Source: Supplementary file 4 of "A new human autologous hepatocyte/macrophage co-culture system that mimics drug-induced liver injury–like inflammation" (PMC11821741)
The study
The authors culture primary human hepatocytes (PHH) together with macrophages at a ratio of 4:1, as a system for studying drug-induced liver injury. The macrophages are either hepatic macrophages from the same liver tissue sample (CoC1) or M0 macrophages made from the THP1 cell line with PMA (CoC2). They compare the two co-cultures with and without drugs.

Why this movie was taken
It appears to belong to the set of time-lapse recordings (files 2 to 5) that describe the morphology and behaviour of the co-cultures, in the part of the study without drug treatment. The caption gives no details, so it is unsure whether this file shows CoC1 or CoC2, and the donor is not given. It is a single panel of transmitted-light, grey-scale images with no fluorescent marker. The red circle and red line are drawn on the images, apparently to track one position over time; the paper text does not explain them. 120 frames; frame interval, total duration and scale are not stated.

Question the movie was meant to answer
How do the cells in the co-culture behave over time in position and shape, and do cells differ from one another in this?

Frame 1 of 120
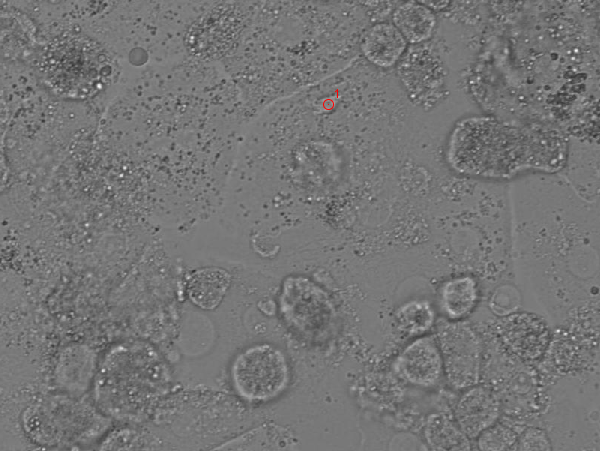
This culture puts two liver partners on one surface: hepatocytes, which carry out drug metabolism, and macrophages, which clear debris and release cytokines that can change how hepatocytes handle or tolerate a drug. In liver, Kupffer cells do this from the sinusoids, while hepatocytes are held in polarised plates by cell-cell junctions. Plated hepatocytes usually stay anchored, whereas macrophages can extend actin-driven lamellipodia and crawl, so the recording, apparently drug-free, tests whether cells differ in movement and shape.

At the start, the cells are attached to very different degrees. Some are compact and granular with sharp refractile borders, alone or packed against neighbours in the lower part of the culture, while others have flattened so far that their margins are faint and their granules lie scattered in a thin layer. Those granules are probably lipid droplets, lysosomes and other vesicles. The open ground between groups shows that the layer is not confluent, leaving room to migrate. A small crescent-shaped rim in this gap may be a ruffling edge of a thin cell, possibly a macrophage. The tracked position lies on a small structure beside a thin, drawn-out cell edge. Without a marker, shape alone cannot assign identity, and one frame cannot show motility.

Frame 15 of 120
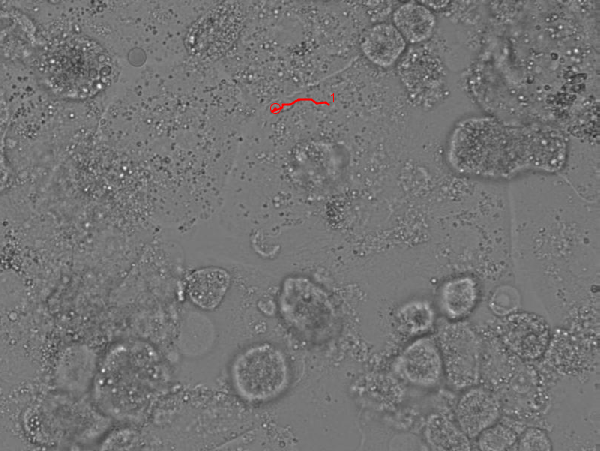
One small, motile body, probably a macrophage or part of one, crawls across the culture while the large granular cells stay anchored, so the cells already differ in behaviour. It starts as a short body with its own bright rim, then stretches and thins as it meets the thin cell margin, and small tips appear ahead of its front. It travels about the width of a rounded neighbour along that margin: it advances quickly, almost stalls midway, moves on, and wavers at the end. Such stop-and-go movement with tips in front fits cycles of actin-driven protrusion, adhesion and rear release. Passive drift is excluded, because its neighbours do not move with it. The distinct rim favours a small separate cell over a granule carried inside the flat cell, although the rim fades as the body thins.

The large cells keep their outlines and contacts, as expected of firmly adhered hepatocytes, though shape does not prove identity. The crescent in the gap has not advanced, which weakens my earlier suggestion that it is a ruffling edge; it may be cell remnant or debris.

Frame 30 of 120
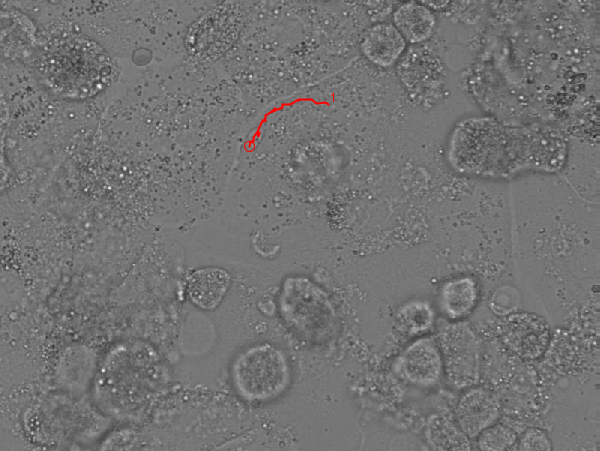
The small body now shows itself as a whole crawling cell that bends its path down the side of the flat, granule-strewn area toward the open gap. It advances fastest in the middle of this interval, then backs up slightly and hesitates before resuming, and its net travel is a little less than before. A short bright tip, then a broader bright fringe, lies ahead of the body around the fast advance, and afterwards a thin outline tapers backwards around it. This is the layout of a crawling cell: a leading lamellipodium, where actin assembly pushes the membrane out, and a body that follows.

Its course follows a faint margin that was already there at the start and still continues ahead of it. That margin runs along the side of the granule-strewn area, so it is probably the border of a spread cell. The small cell may use it for contact guidance, as an adhesive or topographic edge along which protrusions hold best.

The large granular cells hold their positions and contacts, and the crescent stays put, so this movement is local rather than shared drift.

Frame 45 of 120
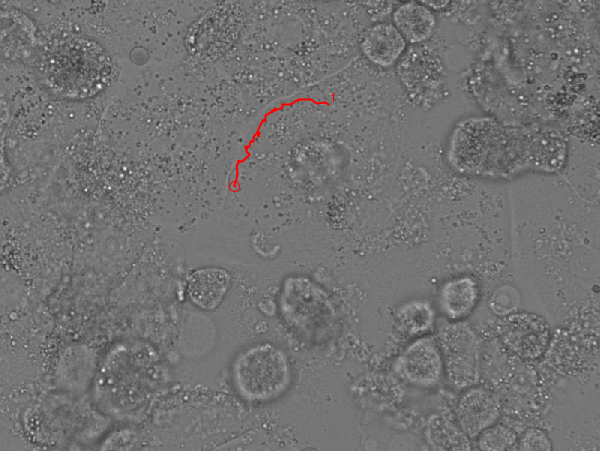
The small cell keeps migrating toward the open gap, in two advances separated by pauses. It barely progresses at first and shifts slightly sideways, moves on, hesitates again, then makes a longer, straighter run that slows at the end. Net travel is a little under the width of a rounded neighbour, so the halts interrupt the movement without cancelling its direction. Such persistence suggests a stable front–rear polarity, with the pauses probably waiting for new adhesions to hold or old ones to let go. Faint thin processes precede the last run, and a thin curved outline accompanies the body.

The cell has now covered part of the margin that lay ahead of it. Because that line existed before the cell arrived, it is not one of the cell's own processes but a separate edge, which strengthens guidance along a neighbour's border. The small, flat, elongated form does not prove a macrophage; another non-parenchymal cell is possible.

The large granular cells and the crescent hardly move, so fast motility remains confined to this small cell.

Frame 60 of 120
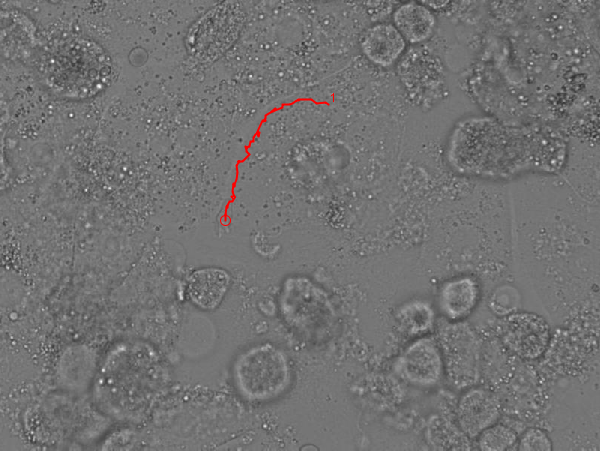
The small cell crawls by testing the ground ahead: protrusions form and are withdrawn before the body commits. It slips back slightly, makes a quick run, then slows and steps sideways toward the flat, granule-strewn area. During this slow phase a broad front with a bright edge spreads ahead of the body but is soon lost. A long thin process then reaches out, and a second quick advance follows. At the end two short prongs project in front, where the granule-strewn area gives way to the open gap. This order fits actin-driven extension, a first protrusion that failed to hold, a second that probably adhered, then myosin-driven pulling of the body. The fork may be two protrusions competing to set the next direction.

The narrowed body trails behind these tips inside a thin outline, so this is a small, very flat migratory cell rather than a granule or ruffle on a stationary cell's rim. A macrophage is plausible, but shape alone cannot decide between it and other small motile liver cells.

The large granular cells keep their places and contacts, so the contrast between anchored and motile cells persists.

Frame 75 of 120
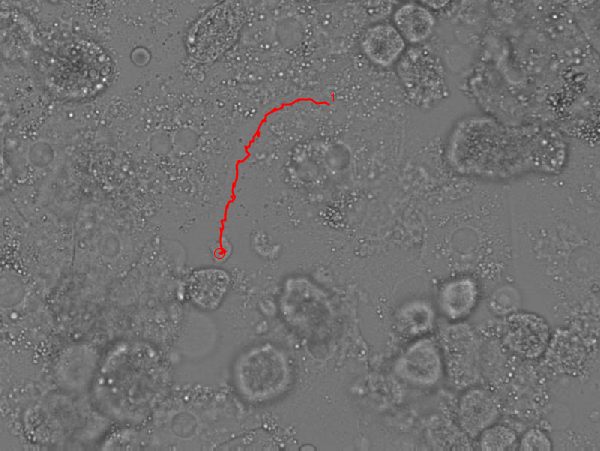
The small cell crosses the open gap, reaches a compact granular cell with a leading process, then draws that process back and changes from an elongated to a more oval form. It advances, pauses briefly while a long process still points ahead, and makes a fast run; at the end of that run a thin tip meets or nearly meets the granular cell's border. The tip then disappears, a narrow space opens again, and in the last third the body gains little ground and wavers sideways. This order resembles contact inhibition of locomotion, in which touching a neighbour collapses the front, although a local cue or simple loss of adhesion could do the same. The granular cell does not shift, so any touch was light. With no dominant front left, the cell is about two-fifths as wide as a rounded neighbour.

Pale round outlines, some paired, become visible within the flat granule-strewn area, helped by a focus shift that also turns granules from dark to bright. They are probably nuclei; since binucleate hepatocytes are common, the margin that guided the small cell may belong to a spread hepatocyte. The large granular cells remain anchored.

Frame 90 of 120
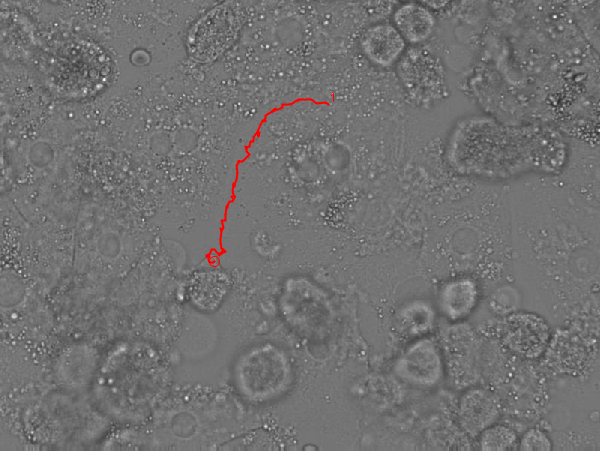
The small migratory cell comes into broad contact with the compact granular cell and pushes it slightly. It first sidesteps along that neighbour's near side with a protrusion pointing away to the flank. As it turns in, that side protrusion shrinks while the edge facing the neighbour spreads onto its border. It then settles there with a thin, tent-like shape whose base lies along the granular cell, and its looping path yields little net progress. The cell has probably traded one front for another, so that adhesion and protrusion now act on the neighbour rather than on open ground.

From the moment the contact broadens, the granular cell's contents and lower edge all shift away from the visitor, by about 3% of the cell's width, while other large cells show no such step. Pressure from the visitor's advancing edge explains this best, although contraction of the granular cell could add to it. The change in its near border therefore comes from contact, not focus alone.

If the visitor is a macrophage, the lingering could be surface sampling of a probable hepatocyte, though adhesion or a simple obstacle would also hold it here; no uptake is visible.

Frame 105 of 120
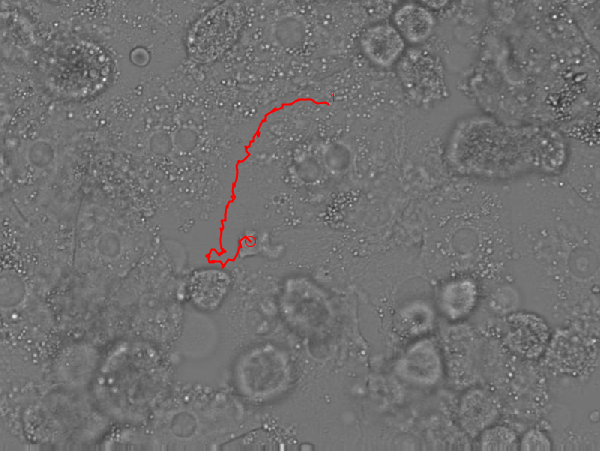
The small migratory cell leaves the compact granular cell, which springs back, and then collides with the crescent and displaces it. The visitor first lingers, spreads along the near border and overlaps its corner, and the granular cell's displacement peaks at about 4% of its width. When the visitor pulls away, the lower part of the granular cell returns almost to its old place and the upper part about halfway. Such recoil on release shows a real mechanical contact with an elastic, well-attached cell; it gives no sign of injury, and the attachment did not last.

The visitor then runs fast across the gap, so it has probably rebuilt a single front. Its body becomes broader, textured and angular, perhaps thicker and more contracted.

The crescent, which had barely shifted until now, moves away from the cell as the cell reaches its near side, and its rounded, textured near side narrows to a thin upright arm. It is thus soft and loosely held, as a cell remnant or a weakly attached second cell might be. If the visitor is a macrophage, debris sampling is plausible, but no engulfment is visible.

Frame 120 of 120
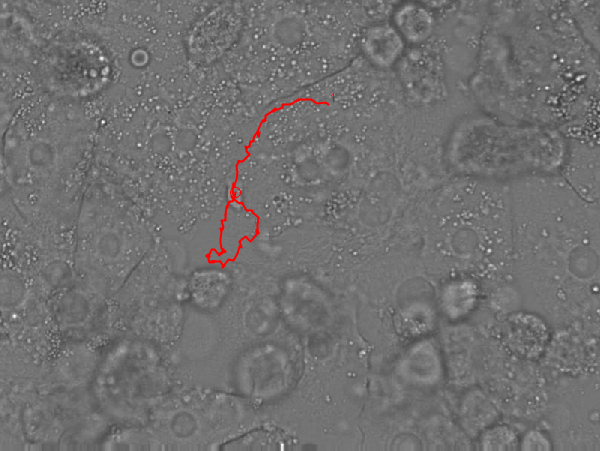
The small migratory cell turns away from the crescent and returns to its own earlier route beside the granule-strewn area. It first slows against the crescent while a broad new front spreads toward the granule-strewn side. It then speeds up and stretches into a wedge whose narrow tail still touches the crescent; the tail comes free, and the cell bends across the gap and slows on rejoining the route. This fits a rebuilt front pulling against lingering rear adhesions until they release. On arrival the cell becomes narrow and points back up its old path, opposite to its first direction. It may be following the same cell border again. A trail it left could also guide it, since some motile cells leave footprints that attract them back (PMC8257581).

The crescent stays behind and was not engulfed. It springs part of the way back but remains displaced, and its inner texture does not return, so the collision left a lasting change.

The large granular cells remain attached to the end, while sharper thin margins elsewhere come at least partly from focus. The culture thus holds near-stationary, probable hepatocytes and at least one roaming, shape-changing cell, plausibly a macrophage but unproven without a marker.

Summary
This co-culture joins anchored, probable hepatocytes with at least one roaming cell, plausibly a macrophage. Adhesion and junctions would hold hepatocytes in place, while cycles of actin protrusion, new adhesion and rear release would move the other cell; none of this machinery is visible here.

From frames 1 to 60 the small, very flat cell advances in stop-and-go steps, with protrusions ahead of its body, along a margin that was there before it arrived and that probably borders a spread hepatocyte. Around frames 68–69 its leading tip reaches a compact granular cell; the tip is withdrawn and the cell is oval by frame 75. From about frame 83 it presses broadly against the granular cell and shifts it by up to about 4% of its width (frames 94–95). The granular cell springs most of the way back once the visitor leaves. From frame 103 the visitor pushes the crescent-shaped structure aside and reshapes it, and by frame 120 it has turned back, stretched, and rejoined its earlier route as a narrow cell. No lasting attachment, engulfment or injury is seen. Real time and speed cannot be given because the frame interval and scale are unknown.

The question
The movie answers partly. Cells clearly differ in position: the tracked cell travels several widths of a rounded neighbour, while the large granular cells stay put. The largest shift measured among them is a slow glide of one rounded cell, by less than a tenth of its width over the whole movie, besides the brief displacement of the visited cell. The tracked cell also changes shape, from elongated (30) to forked (60), oval (75), tent-like (90), angular (105) and narrow (120). It varies its own behaviour too, between directed travel, contact and return. Shape changes in the large cells are harder to judge because focus shifts late on. Another recording of this set (file 3) shows a similar small flat cell creeping along a spread cell's margin, so this behaviour is not unique to one cell. No marker identifies the cell, and CoC1 or CoC2 is unspecified, so differences between cell types, or among macrophages, remain unproven. Adherent human liver macrophages vary in shape, mostly rounded but partly spindle-shaped (PMC8070551). In rat liver cultures, both Kupffer cells and small telocyte-like cells are motile, and the latter travel along hepatocyte borders and loop around hepatocytes (PMC13511627), so a co-isolated non-macrophage is a real alternative.

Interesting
1. The roaming cell physically displaces what it touches: the granular cell moves and largely recoils (frames 83–100), and the crescent moves and stays altered (frames 103–120). Confidence is high for the displacement and moderate for pushing as its cause, since contraction of the granular cell could contribute. Traction force microscopy and an actin reporter in each cell type would separate these, and calcium imaging would show whether hepatocytes sense the contact.

2. The cell follows a pre-existing margin outward and later rejoins its own route (frames 1–60 and 120). It could be guided by a hepatocyte border, or on the return by matrix or membrane it left behind, as shown for other motile cells (PMC8257581). Confidence is high that the margin was there first; the cause of the return is uncertain. Labelled membranes and matrix, and testing whether other cells use the same path, would separate these.

3. The first touch by a leading tip is followed by withdrawal (frames 68–75), but the second contact becomes broad and prolonged (frames 83–97). This could be contact inhibition followed by sampling of a hepatocyte surface, or simply an obstacle. Confidence is moderate for the sequence and low for its purpose. CD68 staining after imaging, and comparison of visits to healthy, stressed and inert targets, would test this.

4. Paired pale round outlines lie within the flat, granule-strewn area (frames 75–120). They may be nuclei of a very spread, binucleate hepatocyte, suggesting uneven spreading among hepatocytes. Confidence is moderate, since focus helps reveal them. DNA, albumin, border and neutral-lipid staining would test this and identify the granules.

